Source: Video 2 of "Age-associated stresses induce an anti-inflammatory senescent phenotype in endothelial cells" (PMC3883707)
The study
The authors expose cultured human endothelial cells to stresses linked to ageing (oxidative stress, altered flow, low oxygen) and test the inflammatory state of individual cells, partly by how neutrophils interact with them.

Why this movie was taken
It is a comparison condition with normal human umbilical vein endothelial cells (HUVECs), not stressed to induce senescence. After 3 days in culture they received TNFα (5 ng/ml, 5 h), an inflammatory stimulus. Purified human neutrophils (1 million per ml) were then perfused over the monolayer in a parallel flow chamber; the methods give 4 dyn/cm² during filming, after stepwise increases. Single-panel greyscale phase contrast, no fluorescent marker. One frame per second; the printed clock runs from 0 to about 59 s. Flow direction is not stated.

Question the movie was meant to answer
How do neutrophils under flow behave over TNFα-treated normal endothelial cells?

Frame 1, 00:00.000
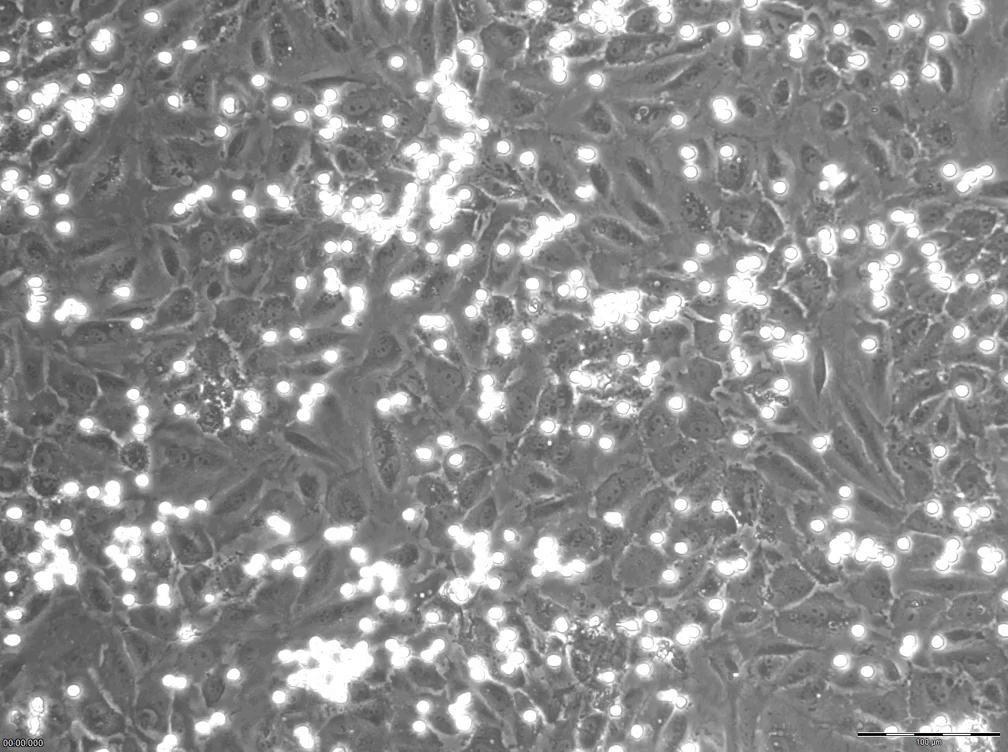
The system is a model vessel wall: a monolayer of HUVECs with human neutrophils flowing over it. The endothelial cells lie flat and mostly confluent, their nuclei, nucleoli and borders visible between the neutrophils, which are phase-bright spheres about 10 µm across. In other work, TNFα acts through NF-κB over several hours to make endothelium display E-selectin, ICAM-1, VCAM-1 and chemokines such as IL-8. Selectins catch neutrophils and let them roll; chemokines then activate neutrophil β2 integrins, which grip ICAM-1 and stop the cell. The movie tests how far along this sequence neutrophils get on unsenescent, inflamed cells under a shear of 4 dyn/cm².

At clock zero the monolayer already carries hundreds of neutrophils, so loading began before filming, probably during the lower-flow steps. Almost all are round and bright, implying that they sit on the endothelium's upper surface and have not spread or crawled beneath it. They are unevenly distributed, some single and others in chains and clumps. Patchy adhesion molecule display or capture by neutrophils already attached could explain this, as could clumping in suspension. One still frame cannot separate rolling from firm arrest; that depends on which cells change position in the coming seconds.

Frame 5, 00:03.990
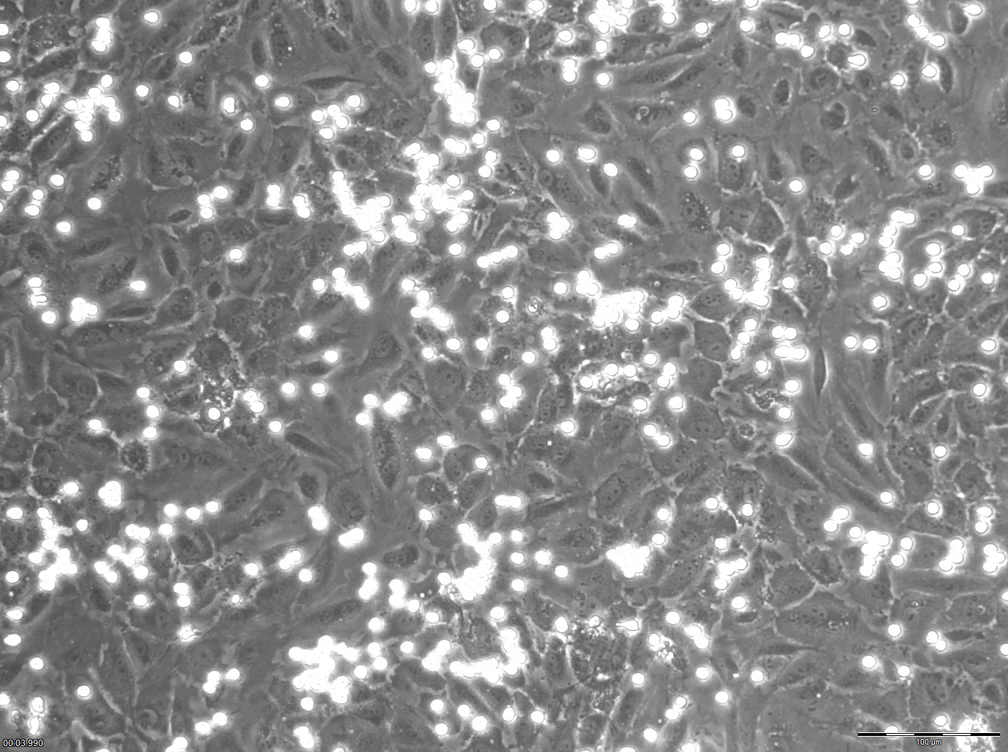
Neutrophils are now clearly rolling on the inflamed endothelium, while others hold still among them. Against fixed endothelial nuclei and borders, every tracked neutrophil that was displaced moved the same way, presumably downstream. Speeds vary widely: about a third of tracked cells moved 10–30 µm in 4 s (roughly 3–8 µm/s), a similar share crept only 2–10 µm, and nearly a third moved less than 2 µm. Unattached cells near the wall at this shear should travel orders of magnitude faster, so the rollers are braked by short-lived bonds, probably E-selectin with neutrophil glycoprotein ligands. The still cells are consistent with integrin arrest, although 4 s cannot exclude a pause.

Capture also continues: a neutrophil pair appears on previously bare endothelium by the second frame, then creeps downstream. Clumps change shape as rolling cells leave or join them, and one near the centre appears to shift in a quicker lurch, leaving single cells behind. This makes many clumps temporary traffic jams rather than fixed adhesive patches. Neutrophils remain round and bright, with no clear spreading or transmigration.

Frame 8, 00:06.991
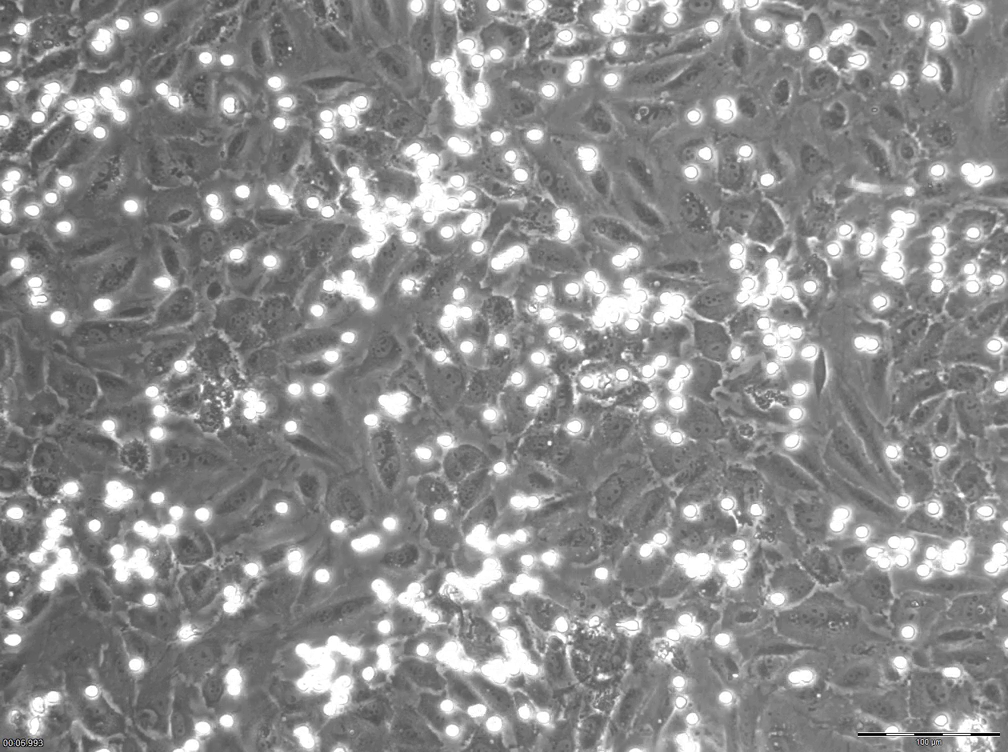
The neutrophils keep rolling downstream in one direction, but unevenly: some creep only a few micrometres in 3 s, while the fastest trackable cells cover about 50 µm, roughly 17 µm/s, above the earlier range. An apparent doublet left of centre pulls apart; one member nearly stops after the first second, while the other rolls on past a neighbouring pair. Cells under the same flow thus differ in their grip, probably because selectin bonds form and break at random and local ligand density varies. The compact clump right of lower centre slides about 45 µm and loosens as it reaches other cells. Clumped cells probably shield one another, feel more drag together and have fewer endothelial contacts.

Some cells and clumps have not moved, strengthening the case for firm arrest without proving integrin engagement. One neutrophil on the downstream side is smeared into a streak within a single exposure, so it travels far faster than the rollers, either still free or just detached. No neutrophil visibly spreads or transmigrates.

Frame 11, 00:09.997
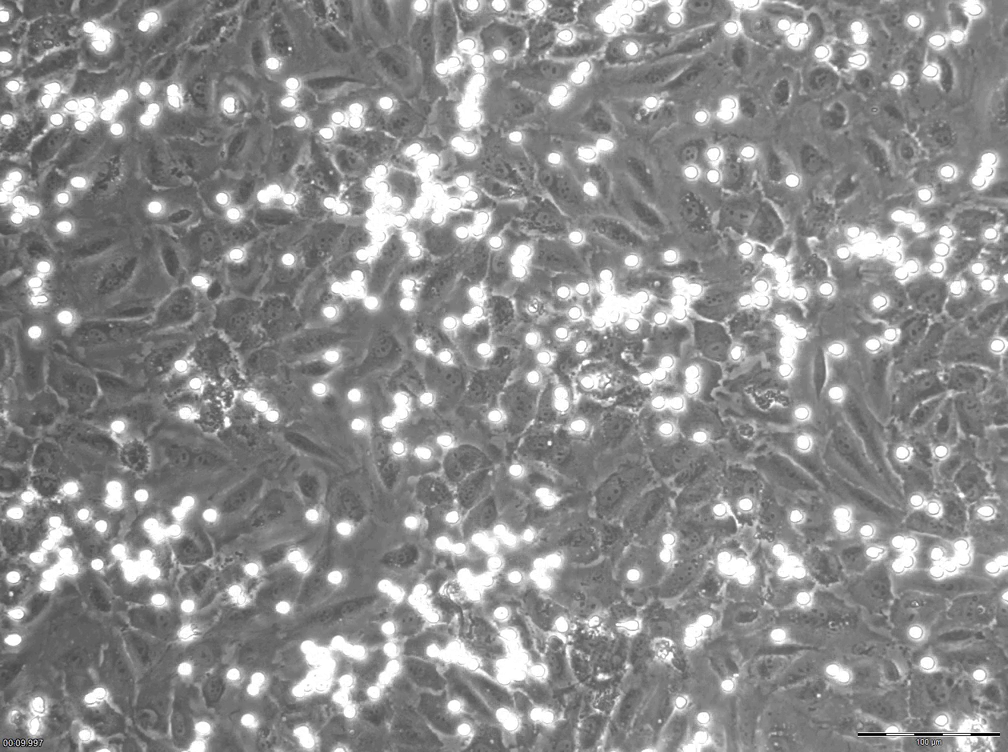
Neutrophils are still rolling on the TNFα-treated endothelium, and their groups are being remodelled by differences in grip. A well-isolated single cell downstream of lower centre advances about 23 µm in 3 s without stopping, within the usual rolling range, so bond formation and breakage stay roughly balanced. The clump near it divides: its leading cells roll on while the rear cells lag, as expected if clump members hold the endothelium separately. Another compact clump, left of centre, also loosens.

Several doublets stay together while turning, such as the pair just below centre that swings from lying along the flow to oblique as it travels about 15 µm. Flow probably pivots one partner around the better-held one. Such pairs may be joined by L-selectin binding PSGL-1, which in other work lets attached neutrophils capture newcomers, but simple crowding could also keep them together.

Scattered singles hold their exact places, so arrest and rolling continue side by side. No neutrophil visibly flattens or transmigrates.

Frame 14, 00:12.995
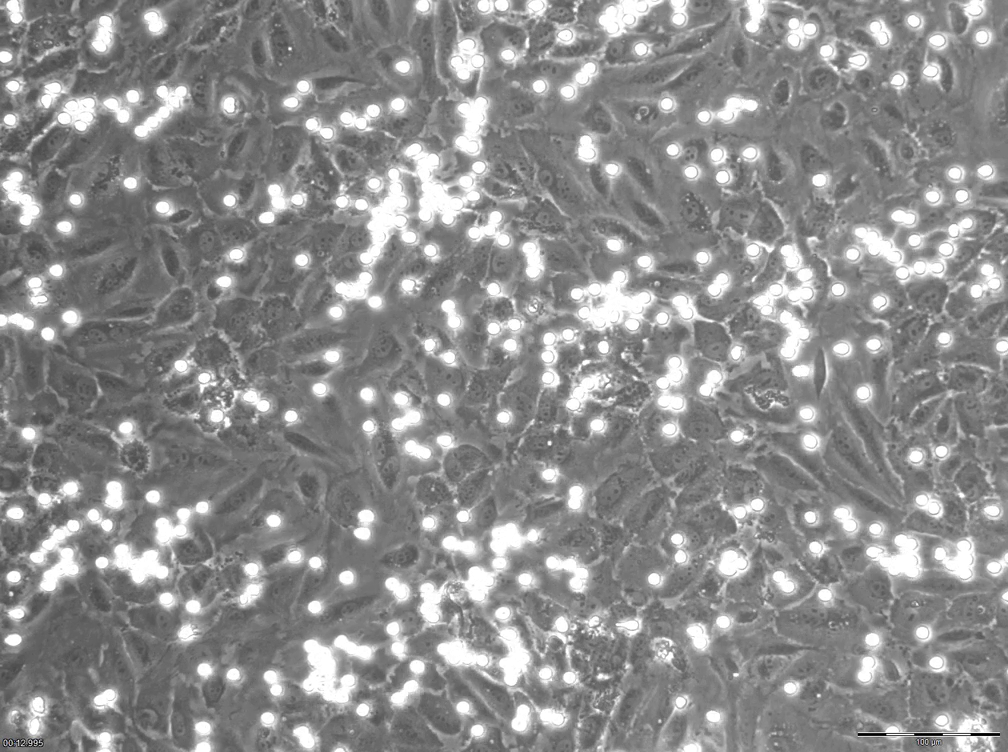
The neutrophils continue to roll, and single cells now show their braking changing from second to second. One lone cell right of centre speeds up, covering roughly 6, 9 and then 10 µm in successive seconds, while another farther downstream slows from about 8 to 4 µm/s. Opposite trends under the same flow point to changes in each cell's own grip, probably the number of selectin bonds at its trailing edge.

The clearest braking event is above and right of centre. A neutrophil appears as a bright body with a short streak upstream, so it slowed sharply within about one exposure, then creeps only about 5 and 2 µm in the next two seconds. It may have come from free flow or torn loose from the trio just upstream, which loses a member. Either way, the endothelium can still catch fast cells.

Several scattered singles have kept their places for this interval. No cell visibly flattens or transmigrates.

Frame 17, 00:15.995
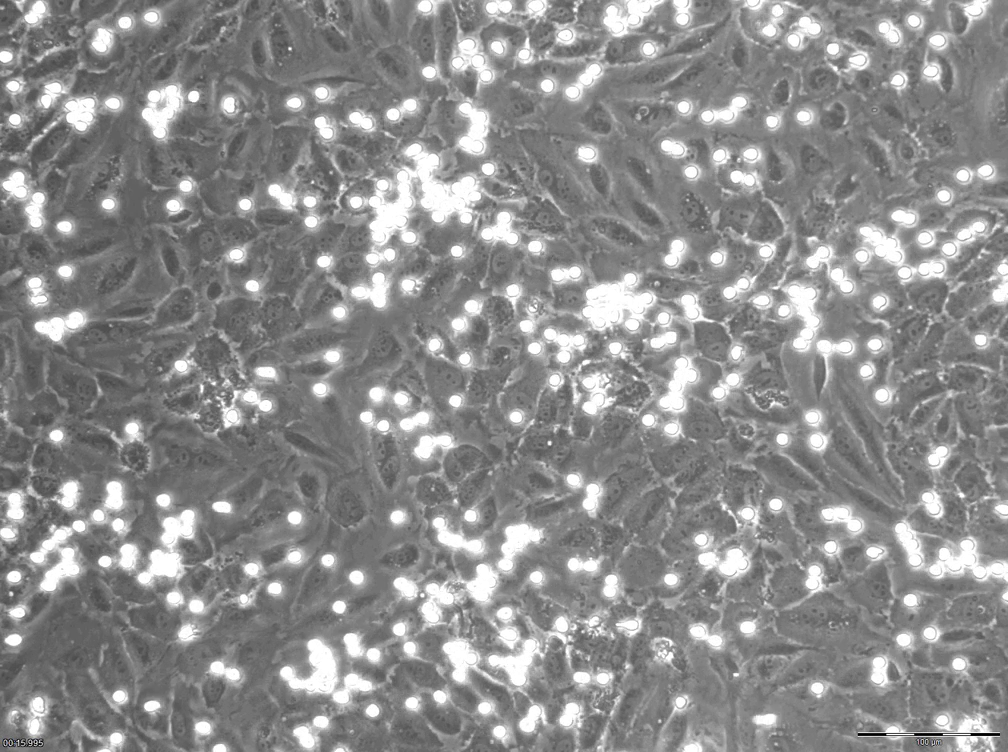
The rolling neutrophils now show the catch-and-release cycle directly: cells lose their hold, skip downstream and are caught again. In a pair upstream of a sparse group above and right of centre, one member edges forward about 13 µm, breaks away as a streak and within about a second is held roughly 42 µm farther downstream beside another neutrophil. Its former partner barely moves. That neighbour may have helped catch it, through L-selectin binding or by blocking its path, or the endothelium may have done so alone. Nearer the downstream side, a single cell covers about 40 µm in two seconds past a spindle-shaped endothelial cell, then only a few micrometres. Its last selectin bonds probably broke before new ones formed.

In the upper left, a creeping chain is overtaken by rollers from behind and bunches into a ring, while a cell leads off its downstream edge, supporting the traffic-jam reading. Some nearby singles remain fixed, and no spreading or transmigration is evident.

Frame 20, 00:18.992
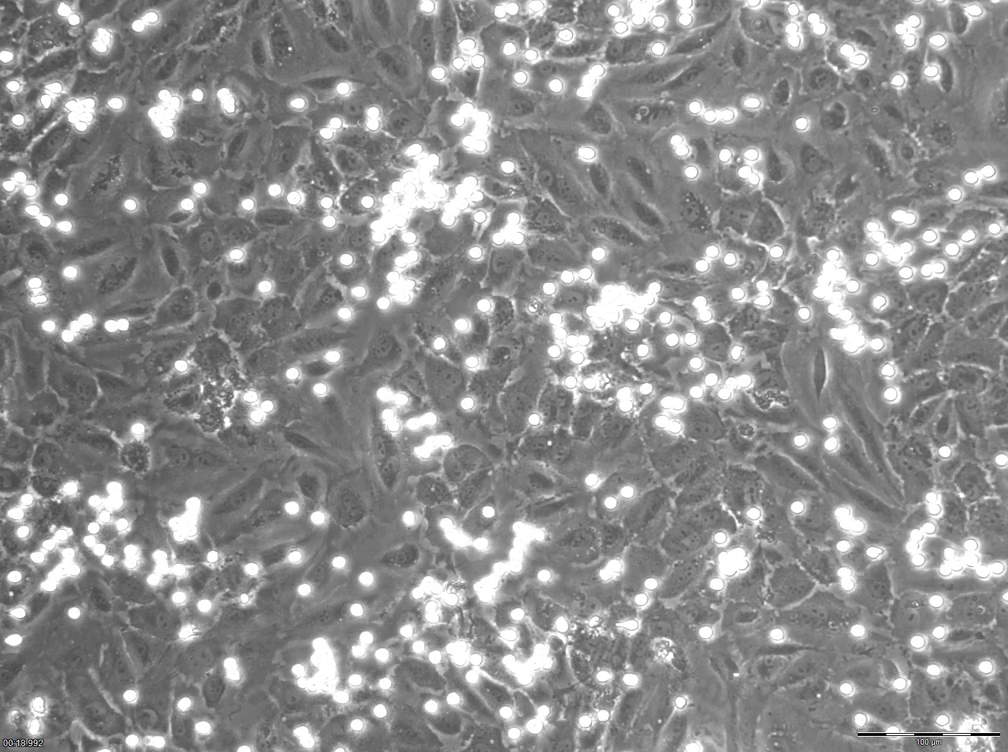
The neutrophils keep sorting by individual grip, and a clump now breaks up to show this. In the column upstream of the spindle-shaped endothelial cell, several members roll away downstream while two in contact with each other keep their places. Those two are probably held by integrins, the departing cells only by selectin bonds. Just below them, a roller closes on a nearly stationary neutrophil and slows to about 2 µm in the last second as they touch, so a well-held cell can start a queue.

Weak grip shows in the lower right, where one single appears to cover roughly 22, 41 and then 16 µm in successive seconds, blurring while fast and rounding as it slows; the endothelium brakes it again without stopping it. Below centre, a side-by-side doublet separates when one member pulls ahead.

Scattered singles remain fixed across the field, strengthening the case for firm arrest. No cell visibly flattens or transmigrates.

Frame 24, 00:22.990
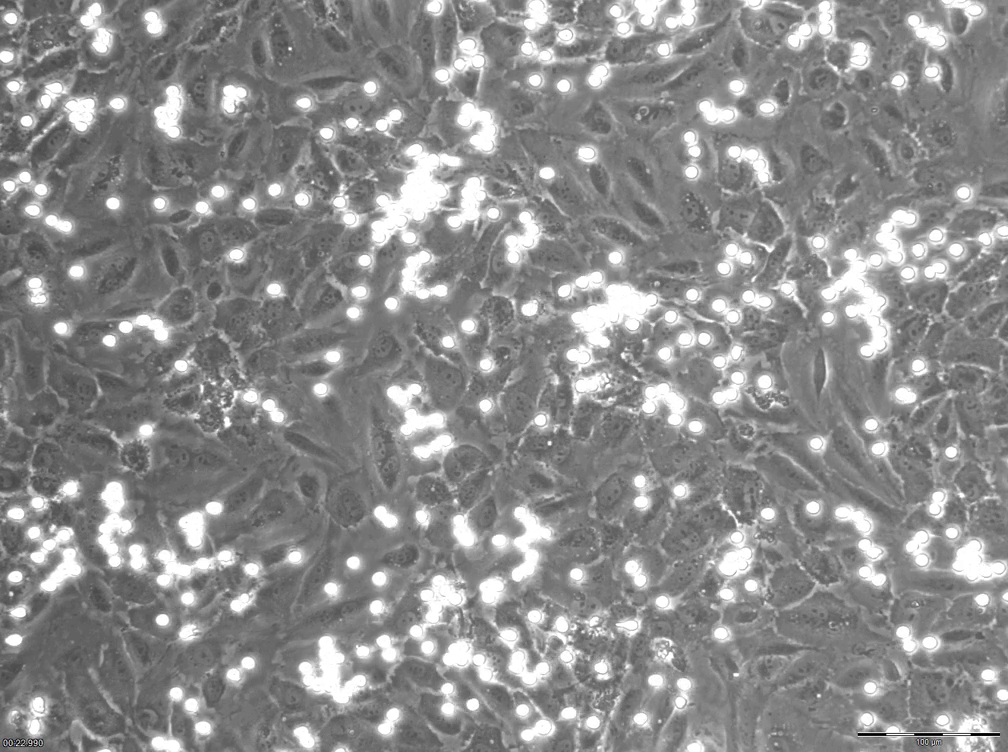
The neutrophils show two outcomes of rolling within a few seconds: grip failing progressively, and grip recovering. Two close neighbours upstream of a compact clump first advance about 6 µm each in one second. One then speeds up, covering roughly 10, 12 and apparently 23 µm in successive seconds and blurring along the flow, while the other slows to 2–3 µm/s before picking up again. This gradual acceleration differs from the abrupt skips seen earlier; probably each lost selectin bond leaves the remaining ones carrying more load.

A loose trio on sparsely occupied endothelium keeps rolling: the rearmost cell surges to about 12 µm/s, draws level with a steadier neighbour at about 5 µm/s, and slows again. Since they roll in separate lanes, this slowing probably reflects changing bonds with the endothelium rather than a blocked path.

The compact clump barely moves while one edge cell creeps away, so some clumps are better anchored than the loose traffic jams. Scattered singles stay fixed, and no flattening or transmigration is evident.

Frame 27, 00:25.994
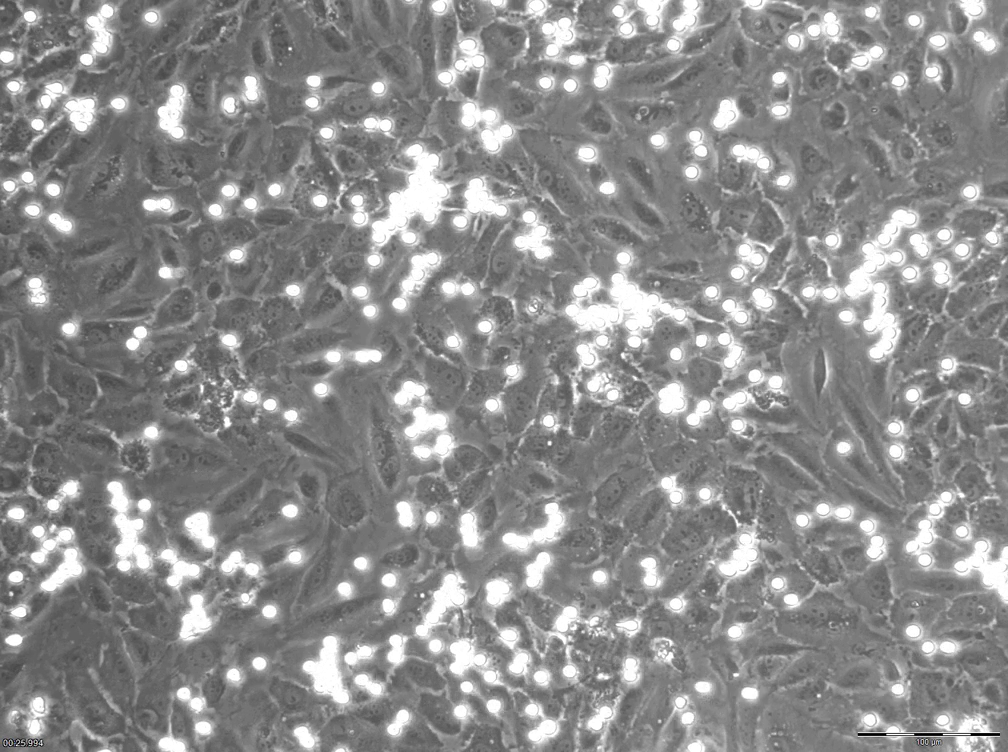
The neutrophils now show how temporary a strong grip can be. A lone cell just below the spindle-shaped endothelial cell creeps about 1–2 µm in the first second, then about 4, then 14. Near-stillness can therefore be a rolling pause, probably a brief excess of selectin bonds, so only the long-fixed singles remain good candidates for integrin arrest.

Touching a neighbour does not always slow a roller. Near the compact clump right of lower centre, a cell moving roughly 11–21 µm/s draws alongside one going 4–9 µm/s, then passes it. Two members of the loose trio meet and roll on as a doublet at about 8 µm/s. Queues probably need a blocked lane or stronger cell-to-cell bonds.

In the arched chain farther downstream, some members hold while downstream ones leave, one as a streak. A single behind it slows from about 17 to 3 µm/s before contact, so the endothelium is probably braking it. No spreading or transmigration is evident.

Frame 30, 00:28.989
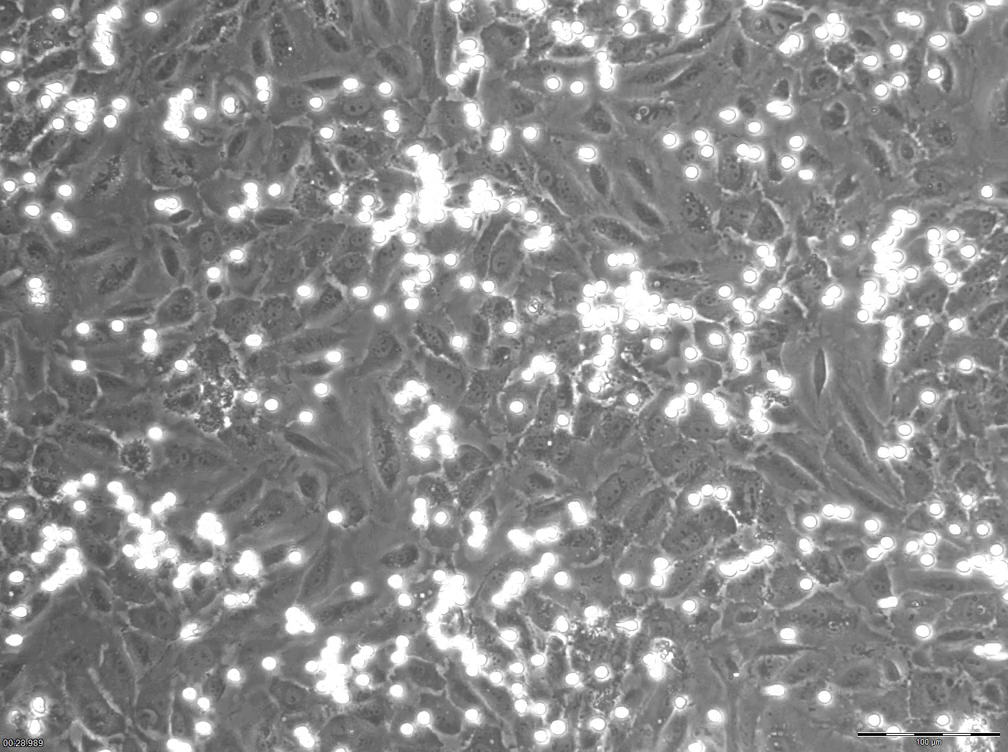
Neutrophils that lose hold together can travel as a group and be braked again on the inflamed endothelium. Just left of centre, a blurred string of touching cells leaves its upstream neighbour behind. What is probably the same string covers roughly 90 µm in a second and meets a slow roller. The merged cluster then moves only about 15 and 12 µm in successive seconds. The roller may have helped catch it through L-selectin and PSGL-1, but endothelial selectins alone could explain the braking. Toward the lower left, another clump jumps about 50 µm in one second, then about 20 µm.

The lone cell that had escaped below the spindle-shaped endothelial cell slows from about 14 to 7–9 µm/s and ends touching a nearly stationary neutrophil. Its slowing begins before contact, so recovered endothelial bonds are the likelier brake. Right of centre, a compact clump opens into smaller groups, again suggesting weak cohesion.

Scattered singles stay fixed, and no spreading or transmigration is evident.

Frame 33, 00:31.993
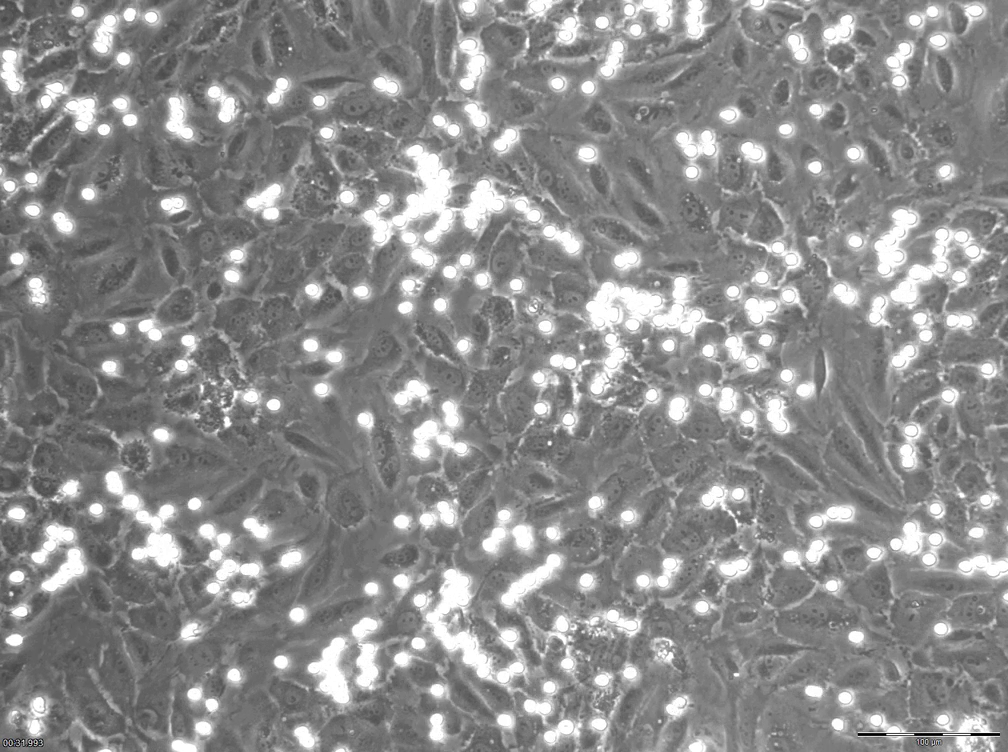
Neutrophils standing in line are now released one by one while those behind them hold, so each cell's own grip on the endothelium matters more than its attachment to neighbours. In a chain on the downstream side of the lower field, the two rear cells stay put while the two leading cells peel off. The first covers about 9, 13 and 9 µm in successive seconds, slowing as it reaches a barely creeping neutrophil; the second speeds up from about 4 to 13 µm/s. The rear pair may be integrin-held, or only pausing on plentiful selectin bonds.

Just below centre, a doublet splits within a second as its leader jumps roughly 23 µm. Both members then roll separately at similar speeds, about 5–7 µm/s, so the endothelium has braked the leader again. Farther upstream, a lone cell slows from about 25 to 6 µm/s without touching another, which favours endothelial bonds as its brake.

Many scattered singles remain fixed, and no neutrophil visibly spreads or transmigrates.

